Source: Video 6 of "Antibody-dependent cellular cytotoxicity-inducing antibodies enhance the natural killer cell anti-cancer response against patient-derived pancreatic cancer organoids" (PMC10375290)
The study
The authors culture human pancreatic cancer organoids, grown from patients' tumours, with IL-2-activated natural killer (NK) cells from healthy blood donors. They film the co-cultures live, with or without antibodies that NK cells can bind through the Fc receptor CD16a: avelumab (against PD-L1) or trastuzumab (against HER2).

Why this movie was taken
It is the trastuzumab condition in a set of three, alongside NK cells only and NK cells with avelumab. Organoids (100 µm or less across) were pre-incubated with trastuzumab for 30 min, then seeded with NK cells on a basement membrane extract layer. Organoids are labelled red (CellTracker Red); green is a caspase-3/7 dye reporting apoptosis; both are overlaid on brightfield. No separate NK cell dye is described. The NK cell dose and which patient's organoids are shown are not stated for this movie. Single panel, IncuCyte, 10x, one image every 30 min for 24 h, clock printed. Scale bar 400 µm; field 1.40 x 1.15 mm.

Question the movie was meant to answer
What happens over 24 h to the organoids, their shape and their caspase-3/7 signal, when NK cells and trastuzumab are present?

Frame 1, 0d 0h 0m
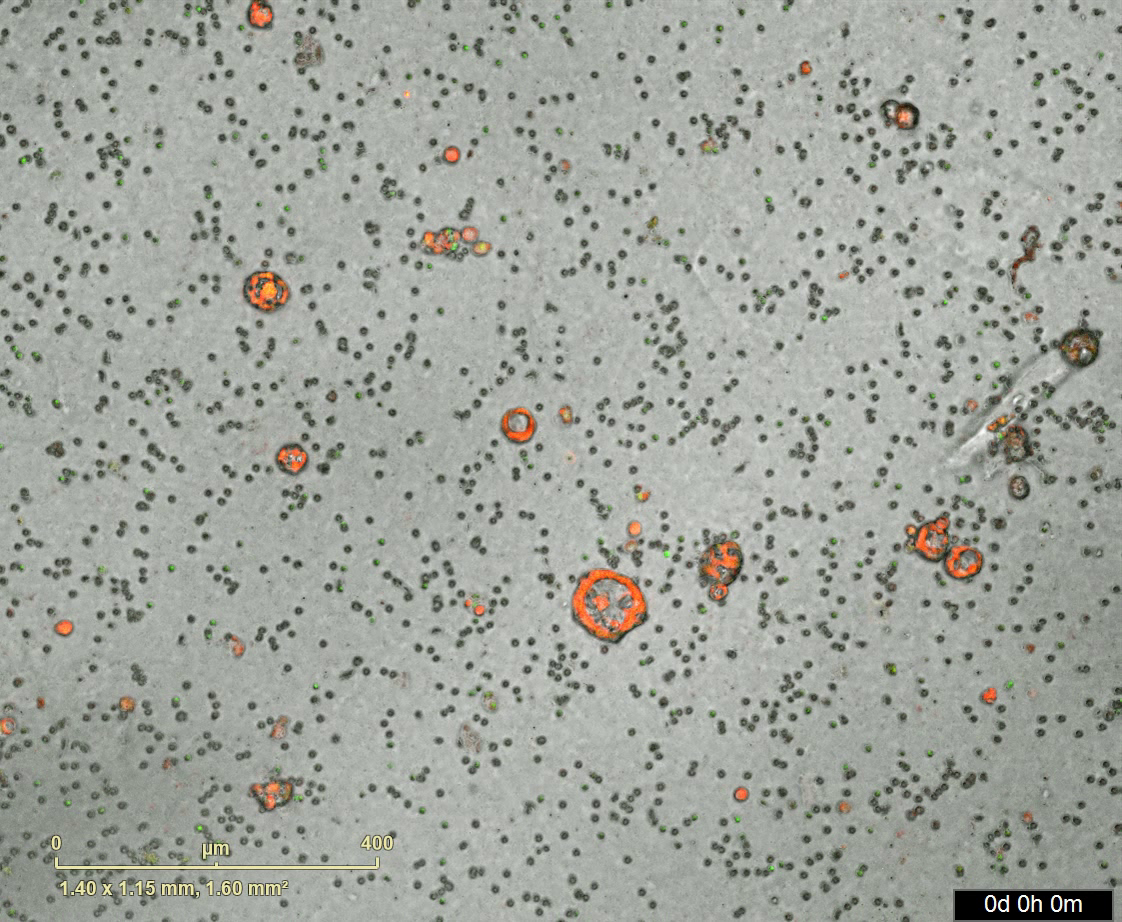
The system is a killing assay in which pancreatic tumour epithelium faces activated NK cells. The organoids are CellTracker-labelled. Several are cysts, including the largest, about 90 µm across, whose continuous labelled wall surrounds a paler lumen containing some labelled cells or debris. Others are compact clusters or single cells. The many unlabelled round cells, roughly 10 µm across, are most likely the NK cells.

Trastuzumab should already coat any HER2 on the tumour cells, leaving its Fc end free for CD16a. In other work, CD16a engagement makes an NK cell polarise and release perforin and granzymes at the contact, and granzyme B activates caspase-3/7 in the target. IL-2-activated NK cells can also kill through their natural receptors, so this movie alone cannot assign death to the antibody.

At this point the attack has barely begun, if at all. The NK cells are scattered singly or in small groups, with only a few beside organoids and no dense cuffs around them. The larger cysts have intact walls and little caspase-3/7 signal. That signal sits mainly in scattered NK-sized spots, probably dying NK cells or debris, and in a few small tumour clusters, which suggests some background death from handling. The darker, weakly labelled organoids may already be unhealthy.

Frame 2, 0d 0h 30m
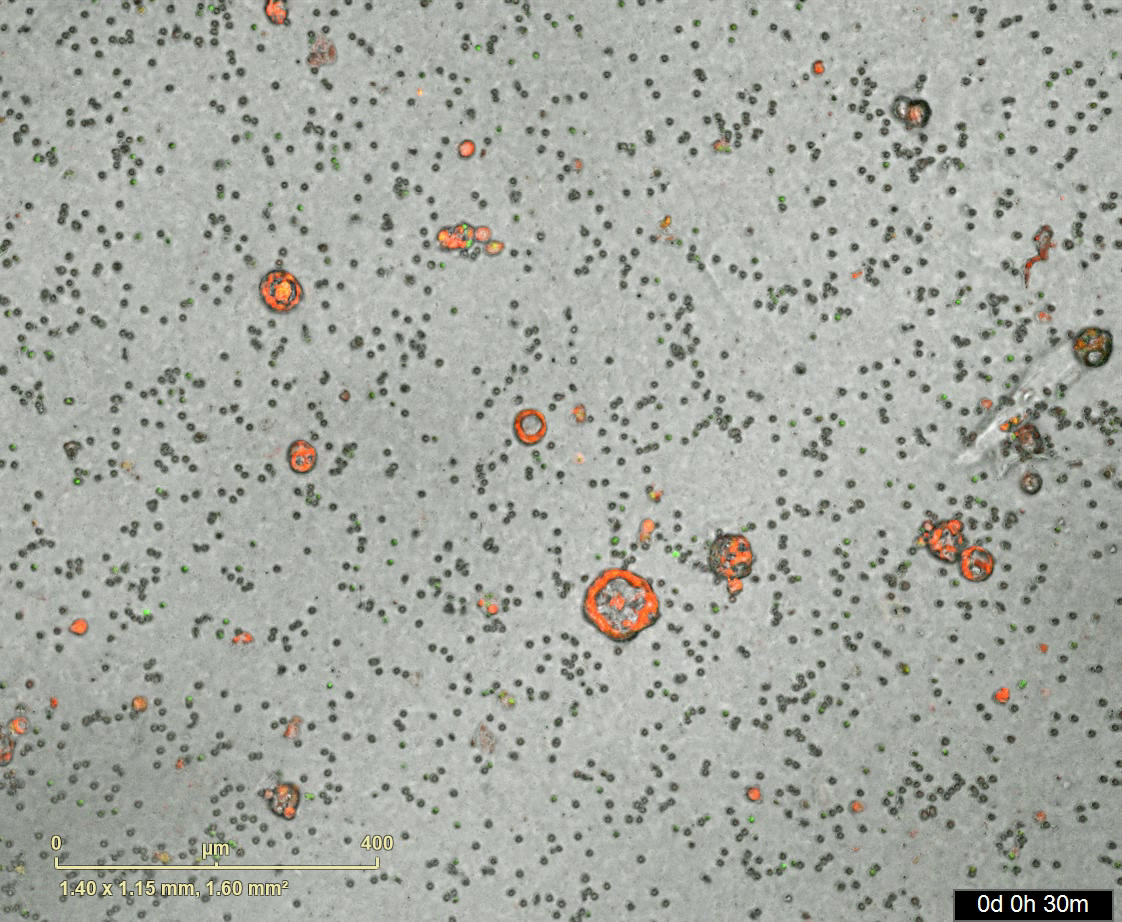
The NK cells have barely started to engage the tumour. Apart from a shift of the whole field, most keep the same neighbours they had at the start, so there has been little net migration, and no dense cuff has formed around any organoid. Single contacts could still be forming, and at this magnification a synapse cannot be resolved.

The tumour epithelium largely holds. The largest cyst keeps a continuous wall and its luminal contents, with no clear rise in caspase-3/7 signal, and the scattered signal in NK-sized spots is about the same. In HeLa cells attacked by an NK cell line, caspase-3 activity follows granzyme B activity by only about 6 minutes (PMC6092488), so the quiet epithelium fits few productive hits so far, although this dye may need longer to become visible.

Several smaller organoids change appearance: the one beside the large cyst shows its labelled patches and attached cell in new positions, and the dark organoid near the fibre-like debris shows its vacuole elsewhere. These organoids are probably rolling or settling on the matrix, so the change is not evidence of killing.

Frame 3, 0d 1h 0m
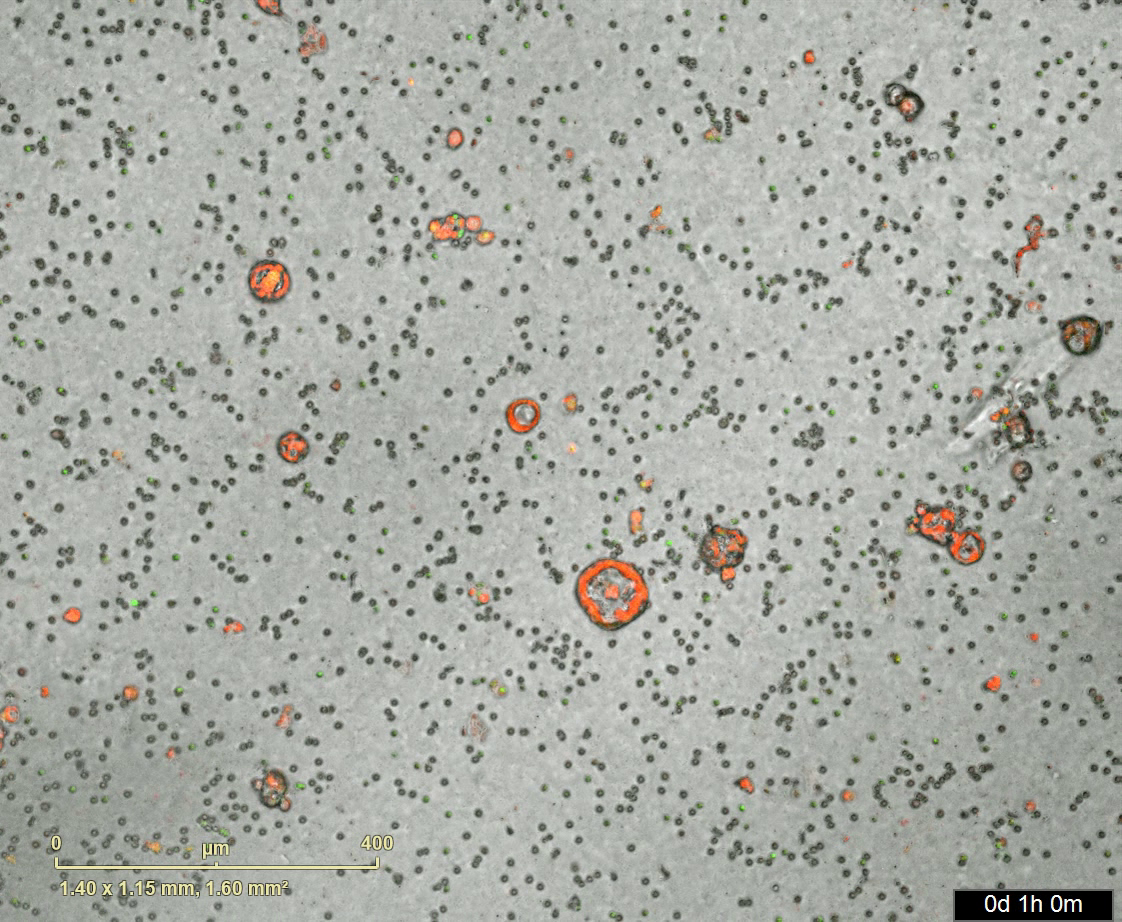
The NK cells are now moving on their own, but mostly among themselves rather than onto the tumour. After allowing for another shift of the whole field, a loose handful of cells in the open area left of the fibre-like debris has tightened into a rosette of about ten, and some cells elsewhere look elongated or paired. IL-2-activated NK cells often cluster and crawl in culture, so this probably reflects activation and local adhesion, not antibody recognition. A few NK-sized cells touch the dark organoid and the one at the debris, but no cuff has formed.

The tumour epithelium still holds: the largest cyst keeps a continuous wall, and its caspase-3/7 signal has not clearly risen, nor has it in the other cysts. The two-lobed organoid has turned, and the knobbly organoid touching a small cyst shows its labelled patches rearranged, most simply by rolling or settling. If CD16a contacts have begun, they have not yet produced visible tumour apoptosis.

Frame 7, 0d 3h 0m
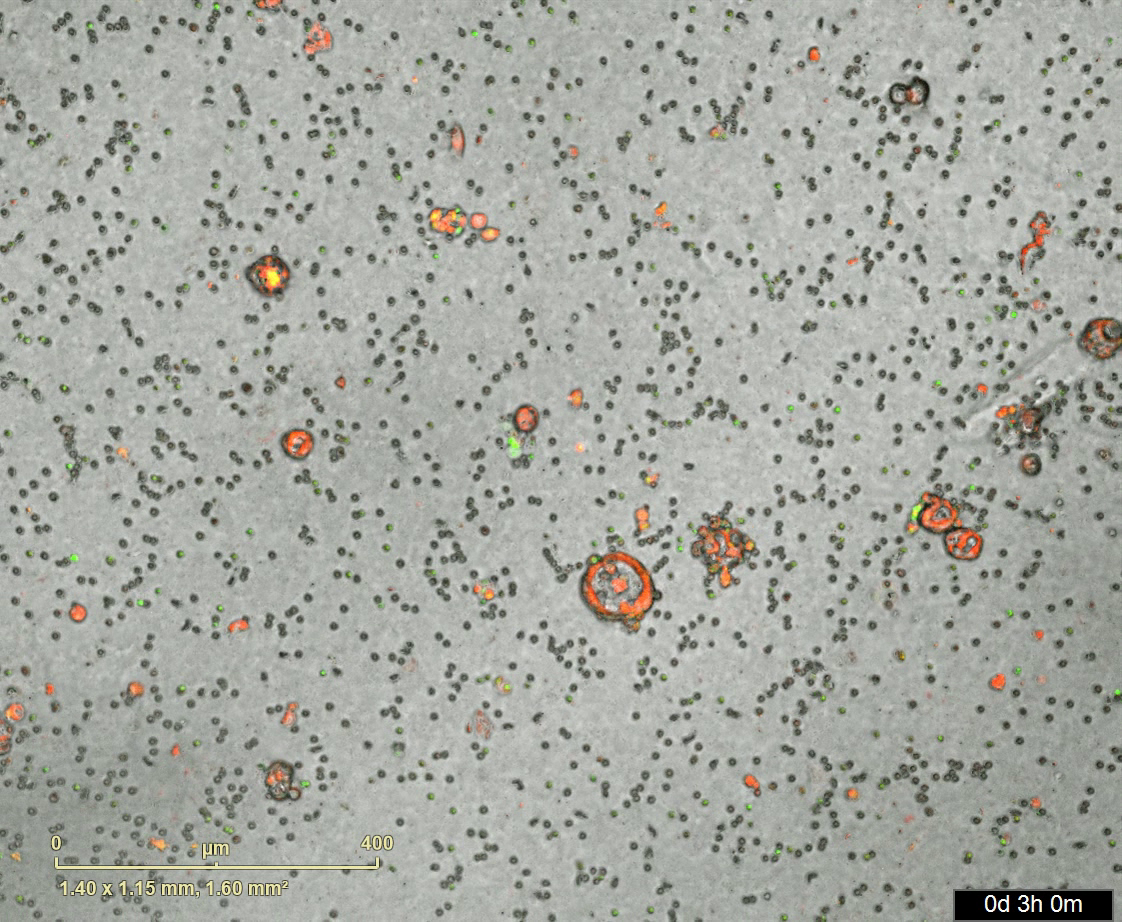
Tumour apoptosis has now become visible, but only in some organoids. Cells on the outer edge of the knobbly organoid that touches a small cyst turn strongly caspase-3/7-positive by 1h 30m and stay so, while the rest of that organoid remains largely negative. In the upper left cyst, caspase signal builds in the core from about 2 h, and its smooth outline roughens. The small open cyst up and left of the largest one loses its lumen and shrinks by 2h 30m, before a caspase-positive clump appears beside it at 3 h, probably because its epithelium was breached and shed dying cells.

Beside the largest cyst, the organoid becomes ragged and gathers NK-sized cells, so rolling alone no longer explains its changes. The largest cyst keeps its wall, though small cells now stick to its edge. This patchy onset fits granzyme delivery at a few contacts, but natural NK killing or pre-existing damage could also contribute. Most NK cells remain dispersed.

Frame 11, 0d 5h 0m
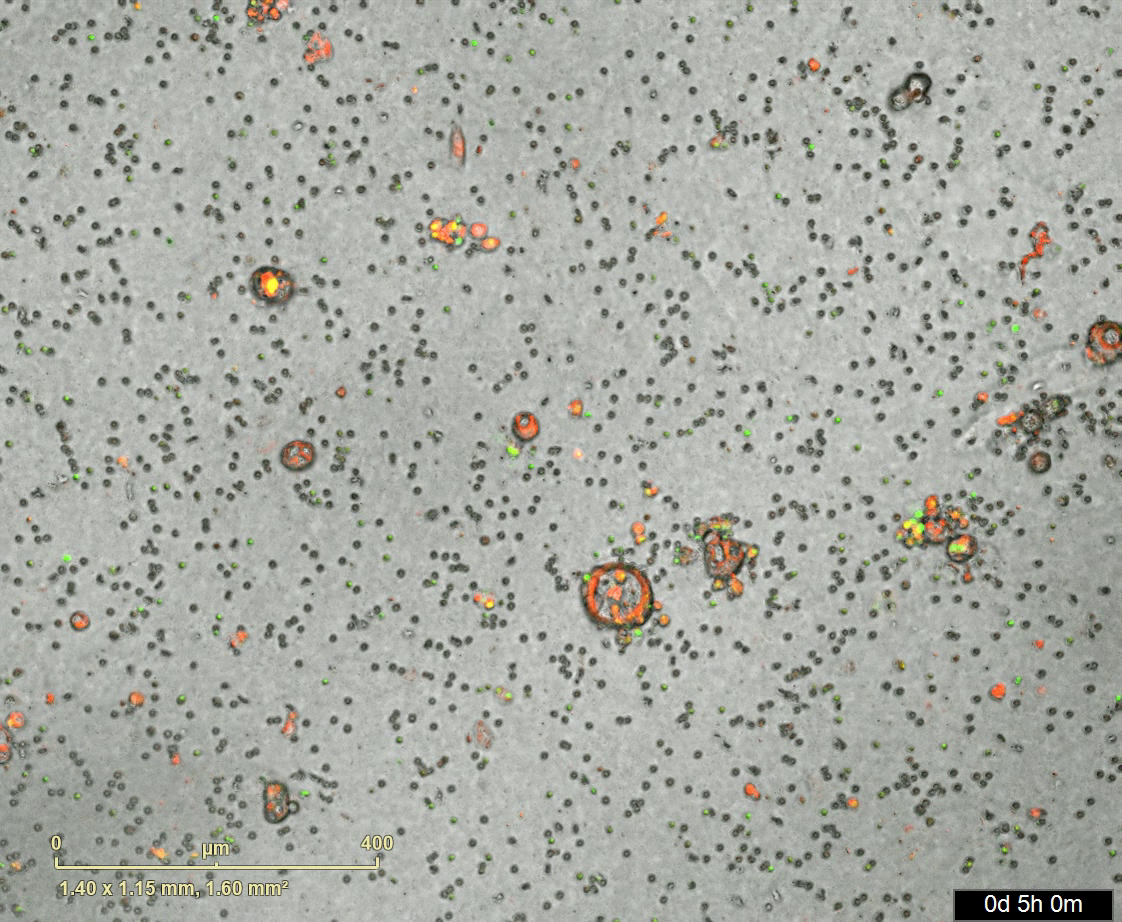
The attack is now taking apart whole organoids, most clearly the touching pair. In the knobbly organoid, apoptosis spreads from the flank that was already caspase-positive: rounded positive cells pile up there by 4h 30m, and by 5h the ring beside them has lost its open lumen and shrunk to a compact, still tracker-labelled core with NK-sized cells around it. In fly epithelium, a caspase-3 homologue cleaves β-catenin and helps clear cadherin from the junctions (PMC2657781); something similar may loosen this edge. Its partner cyst turns angular at 3h 30m, dims in tracker and loses its clear lumen at 4h, then is smaller and caspase-positive inside at 4h 30m. Part of the tracker is visible again by then, so a tear and contraction, or a change of focus, explains the dimming better than lasting leakage through perforin pores.

The small cyst up and left of the largest one, which shrank abruptly from about 41 to 32 µm at 2h 30m, stays that small but reopens a little lumen by 4h, with the caspase-positive clump still beside it. Its epithelium has probably resealed after a breach.

NK-sized cells also build up on the organoid at the debris without a clear caspase rise. The ragged organoid sheds labelled cells, while the largest cyst keeps its wall despite a few caspase-positive cells at its edge.

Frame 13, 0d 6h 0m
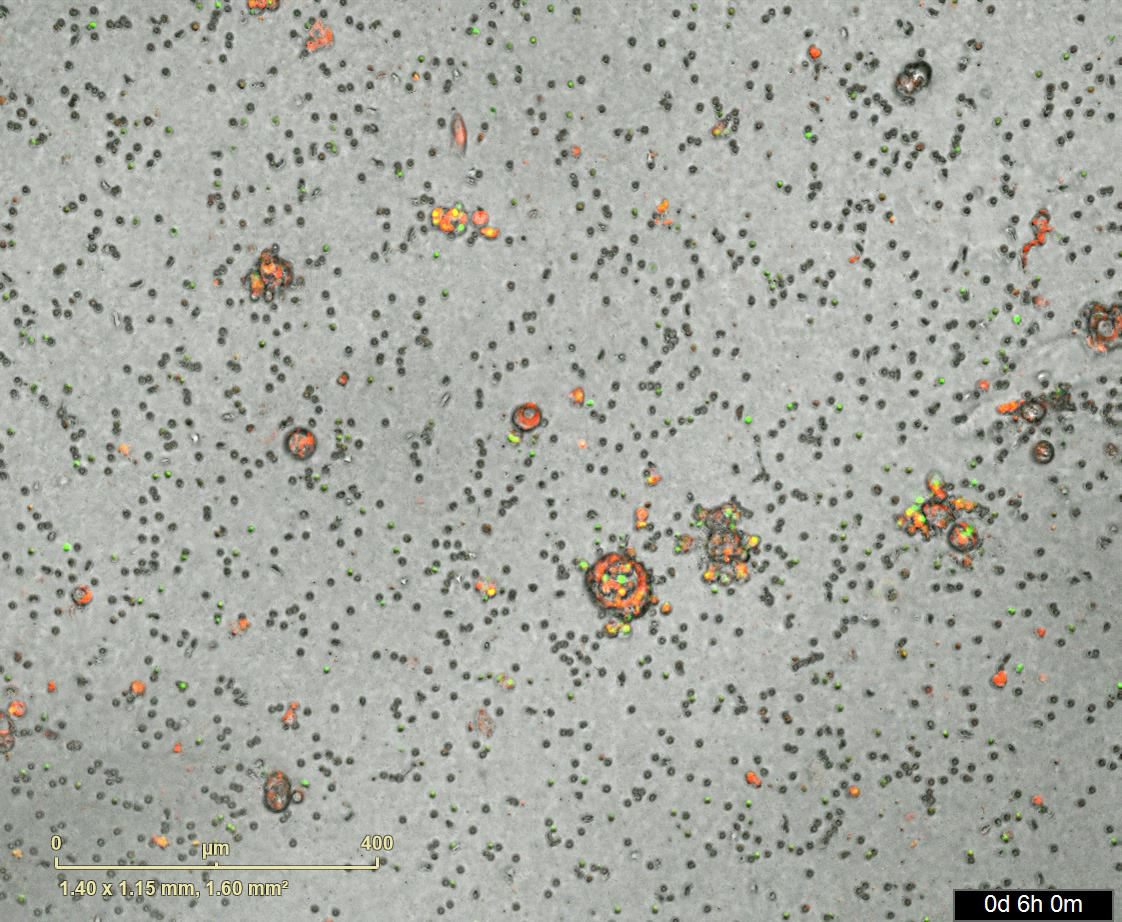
The killing has now reached the better-sealed cysts. In the largest one, caspase-3/7 signal appears among the luminal cells at 5h 30m. By 6 h, several positive cells crowd its filling lumen, and NK-sized cells and positive cells stud its rougher rim. The labelled wall still encloses most of it, so these are probably dying epithelial cells shed inward, though NK entry cannot be excluded.

The upper left cyst fails faster. It holds its shape and bright caspase-positive core until 5h 30m, then within half an hour becomes an irregular clump with the core signal mostly gone, probably because the weakened epithelium ruptured and lost its dying contents. The cyst at the right edge turns angular, then frayed, without a clear caspase rise, while the ragged organoid breaks into clusters with caspase-positive cells at its margin.

Several smaller cysts are closed at this stage, including the one that shrank earlier, which again encloses a small lumen; susceptibility or NK contact therefore differs between organoids.

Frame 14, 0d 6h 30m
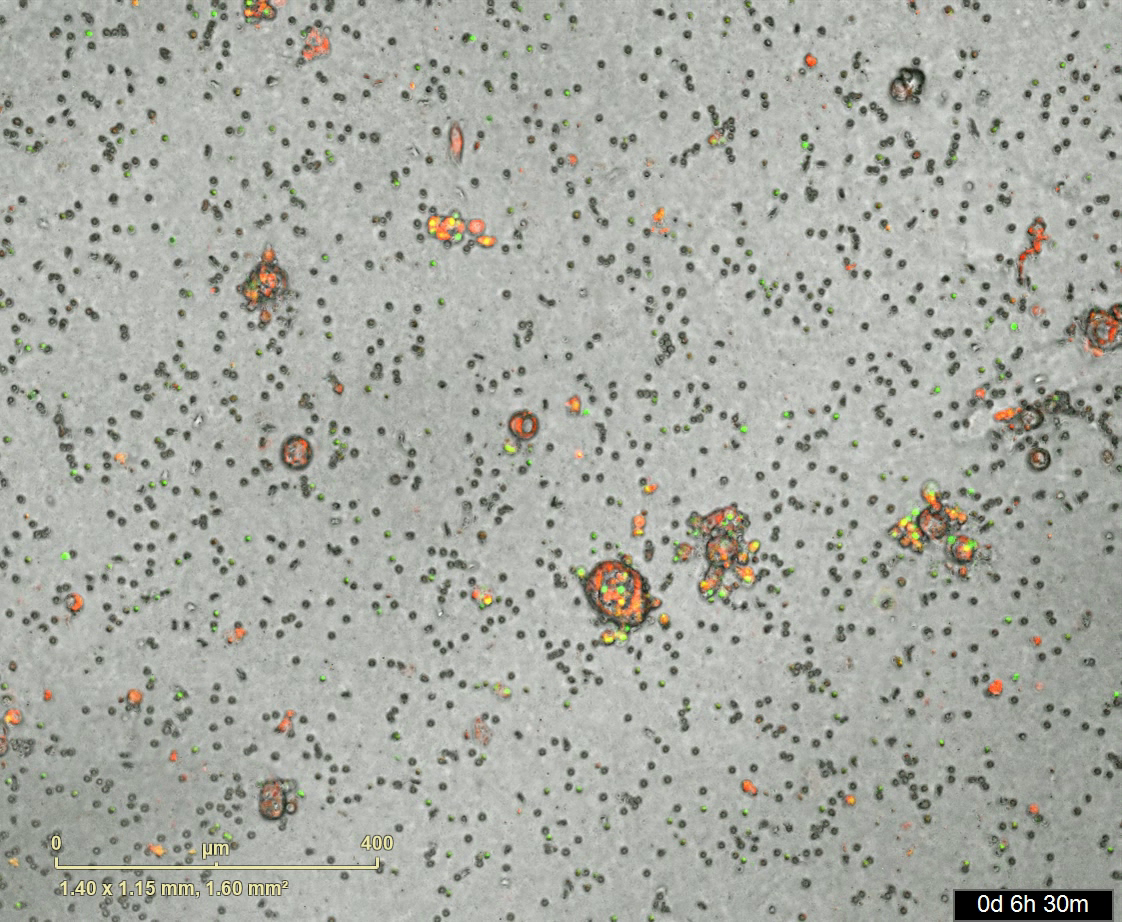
The killing continues mainly in organoids already under attack, with no new wave across the field. The knobbly organoid's partner cyst changes most clearly: its smooth round outline becomes uneven, and caspase-3/7-positive cells now sit at its flank, with NK-sized cells alongside. Its epithelium is probably losing cohesion as wall cells die, though rotation could bring cells that were already positive into view.

The largest cyst goes from round to angular, still holding caspase-positive cells in its lumen. Uneven loss of wall tension, or cells pulling on its edge, could distort it this way; the labelled wall is still mostly continuous, so it has not clearly ruptured. The upper left remnant stays an irregular clump fringed by NK-sized cells. The lower left organoid turns boxy without a clear caspase rise, so shape change alone does not establish apoptosis there.

Two smaller cysts near mid-field stay closed, and most NK cells remain dispersed, consistent with local contacts setting where damage occurs.

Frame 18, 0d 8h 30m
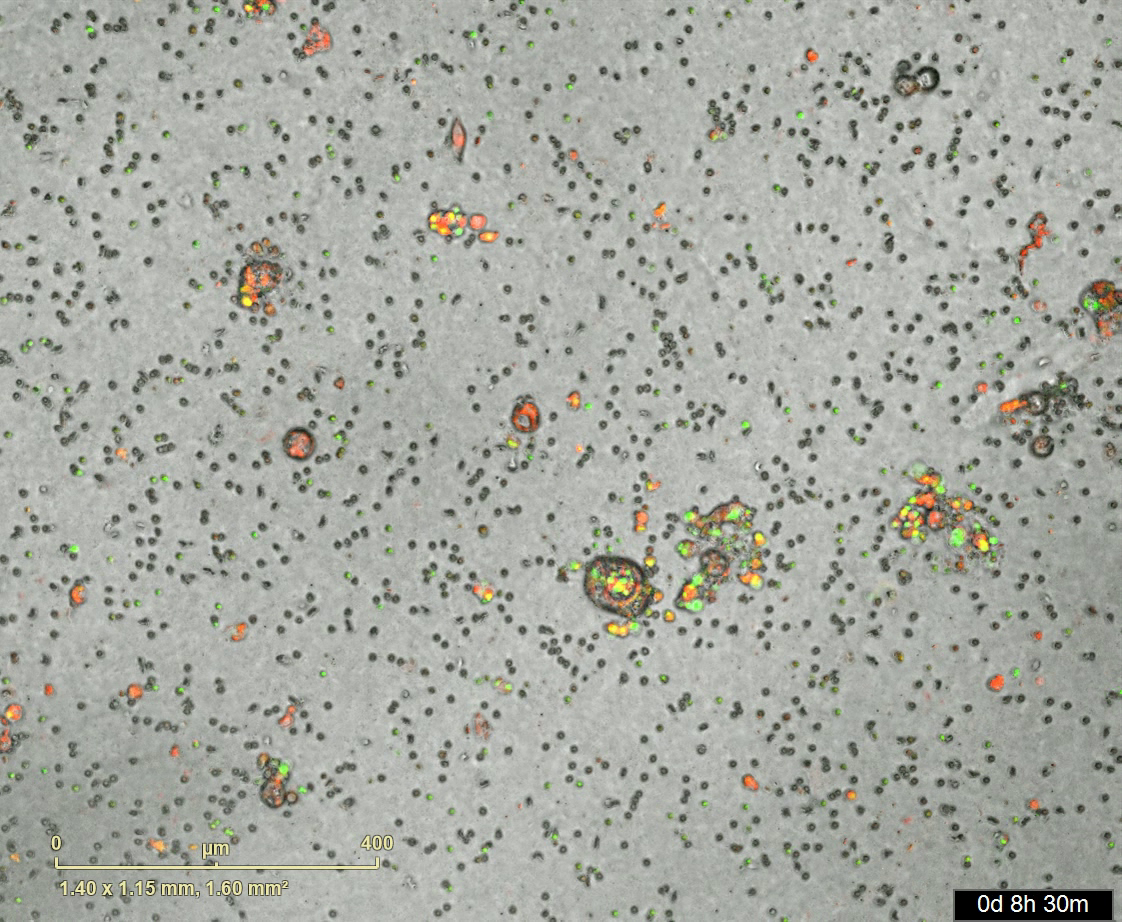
The tumour epithelium is moving from injured walls to outright collapse, and apoptosis now reaches organoids that had only changed shape. The touching pair has come apart: by 8h 30m it is a loose heap of rounded, largely caspase-3/7-positive cells around one compact labelled core, the last of the knobbly organoid, which is still negative. A few swollen, faintly positive bodies among them may be dying cells whose membranes are failing. The ragged organoid also loosens and gains caspase signal from 7h, leaving a vesicle-like core.

The largest cyst contracts from about 85 to 70 µm across while its lumen packs with caspase-positive cells and its wall loses much of its tracker from about 7h 30m. Loss of wall cells and lumen fluid would do this, though focus could contribute to the dimming.

The lower left organoid gains caspase-positive cells from 7h. The right-edge cyst loses its lumen and separates into two clumps by 8h, one with a caspase-positive flank by 8h 30m; in both organoids, deformation was visible first. One mid-field cyst becomes oval and the other stays round, both without clear caspase signal, so killing remains uneven.

